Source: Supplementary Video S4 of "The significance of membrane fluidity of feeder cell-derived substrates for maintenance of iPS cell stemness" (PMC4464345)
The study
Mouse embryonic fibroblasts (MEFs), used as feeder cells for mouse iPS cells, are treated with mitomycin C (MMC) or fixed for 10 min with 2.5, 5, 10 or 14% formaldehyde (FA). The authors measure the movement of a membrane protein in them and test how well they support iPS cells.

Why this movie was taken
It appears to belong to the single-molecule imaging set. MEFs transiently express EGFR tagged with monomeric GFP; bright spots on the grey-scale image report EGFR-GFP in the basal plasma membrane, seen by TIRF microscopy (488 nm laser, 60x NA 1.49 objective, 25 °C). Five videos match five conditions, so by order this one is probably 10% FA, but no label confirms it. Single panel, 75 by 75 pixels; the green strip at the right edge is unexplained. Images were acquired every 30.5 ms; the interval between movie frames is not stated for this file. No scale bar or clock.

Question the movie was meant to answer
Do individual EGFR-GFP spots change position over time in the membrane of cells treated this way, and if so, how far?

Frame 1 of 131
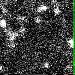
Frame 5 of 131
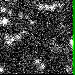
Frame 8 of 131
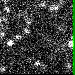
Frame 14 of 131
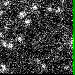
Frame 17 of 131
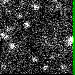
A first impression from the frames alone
Widespread receptor diffusion in a file that, by order, should show 10% formaldehyde fixation. Nearly every trackable EGFR-GFP spot changes place by one to several spot widths, in unlike directions, from the first frames to the last. According to the notes, most spots in the four companion movies stay put. Crosslinking to neighbouring proteins and cortex should immobilise most receptors, so either the file is the mitomycin condition under another number, or EGFR in this cell escaped fixation (few reachable amines, incomplete fixation, or an unconnected lipid phase). The first is likelier; the second would matter for what a fixed feeder surface presents to stem cells. The movement is seen; the condition is inferred.

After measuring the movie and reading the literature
Movie likely shows unfixed cell, not formaldehyde
The receptors in this one movie really do wander freely, and comparison with the paper's other four movies and its own graphs suggests that it shows the live, mitomycin-treated cell rather than the 10% formaldehyde cell that its file number was taken to mean.

No label or legend for this movie could be read, so what follows about its condition is inference; the movement itself is seen.

The movement is real. In S4, 30 of 30 tracks of ten frames or more are mobile, with a straight mean-squared-displacement curve and D = 0.975 px2/frame. A method without tracking gives 0.93. The tracker returns zero on simulated static spots and 0.91 for a true 1.0. Spots do not move together (0.037), so drift is excluded. Over nine tracking settings that also admit shorter tracks, 85-97% are mobile, 38 of 39 at the default.

The four companions differ. By default 4/56 tracks move in S1, 0/35 in S2, 7/31 in S3 and 16/41 in S5. S5 is therefore mixed, which the first reader's notes missed.

The paper plots the same grouping: mitomycin nearly all mobile, 2.5% formaldehyde intermediate, 5, 10 and 14% mostly immobile. D for S4 over S5 is 3.4 pooled (interval 1.8-9.6) and 2.9 by a slope like the paper's, against 2.8 in print. At 30.5 ms per frame, S4 = 10% would require 16 nm pixels and spots smaller than light can form; S4 = mitomycin requires 57 nm, which gives spots of ordinary size. And if file order followed concentration, S1 would be the live cell, yet it is almost frozen.

Some measurements fit less well. S5's mobile fraction, 37-67%, stays below the printed 77% for 2.5%. The S4/S5 ratio ranges from 2.1 to 8.2 with linking distance. By the paper-like slope, S3 comes out above the printed 0.008 um2/s in most settings and S1 in some, though pooled fits put S1-S3 below it at 57-67 nm per pixel. Single cells and a simple tracker may account for this, but that was not tested.

Weighing these: about 87% that S4 is mitomycin; 9% that S4 is 2.5% and S5 mitomycin; 2% each for true 10% formaldehyde and for a different scale or interval. The first reader's preferred reading holds, except that 'another number' implies an error: no stated label is known to be wrong. Escape from fixation is not supported. Residual receptor motion after paraformaldehyde alone is already known, the source paper reports it for EGFR at 2.5%, and live EGFR-GFP at 0.16 um2/s is in print.

The claim covers one cell patch in one movie. Legends or raw metadata would settle it. As a finding it is ordinary: the expected behaviour of an unfixed membrane, already plotted in the paper.

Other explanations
(a) S4 is 2.5% FA and S5 is MMC (descending order 14, 10, 5, 2.5, MMC): about 9%. For: that order puts the three immobile files first, and single cells vary. Against: S4 exceeds S5 in D in 9 of 9 settings and S5 has 37-67% mobile tracks against 97% in MMC; the implied pixel sizes, 34 and 105 nm, disagree threefold (assumes the same scale and interval).
(b) S4 is truly 10% FA and EGFR in that cell escaped fixation: about 2%. For: nominal file order; some membrane receptors keep mobility after PFA alone. Against: by the same order S1 would be the live MMC cell, yet only 4/56 of its tracks are mobile; paper plots about 13% mobile and D <0.008 um2/s at 10% FA.
(c) Drift: rejected, co-motion 0.037.
(d) Linking error, noise or blinking: rejected as the main cause by the tracker-free D and static simulation; it does inflate D in S1-S3 and S5 at the 8 px linking distance.
(e) Different playback interval or magnification in S4: about 2%. All files share size and frame count and noise correlation; rescaling time alone would not turn a fixed spot into an unconfined one, but the interval itself is unstated.

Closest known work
PMC4464345 (opened; source, nearest): same receptor and cells; its MMC and 2.5% FA values account for S4 and S5. Left as new: only the note that file order probably does not follow concentration order.
PMC5051640 (opened, passages): residual mobility of membrane receptors after PFA alone, immobilised by adding 0.2% GA; live LYVE-1 D = 0.11 um2/s; summarises Tanaka et al. 2010. Same phenomenon as rival (b), at lower dose, other receptors.
PMC6076334 (opened, passages): EGFR-GFP TIRF tracking in live cells, D = 0.16 um2/s without EGF; same size as MMC value; no fixation in passages read.
PMC6288139 (opened, passages): protein mobility during fixation; no EGFR tracking in passages read.
PMC3292564 (listing only): fixed MEF feeders support miPS cells.
Tanaka et al. 2010 Nat Methods: not found in PMC; known through the source paper and PMC5051640.

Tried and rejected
Global drift; false motion from linking or noise (simulations, tracker-free correlation; 9 tracking settings); change within the movie (halves); reused footage (movie-mean correlations between files within +/-0.13). Tracker-free correlation reads S5 as D about 0, against the track result; its bright fixed spots dominate the peak (inference), so it was not used to rank S5. Could not be run: reading the legend file or movie metadata, and any repeat cell at 10% FA.

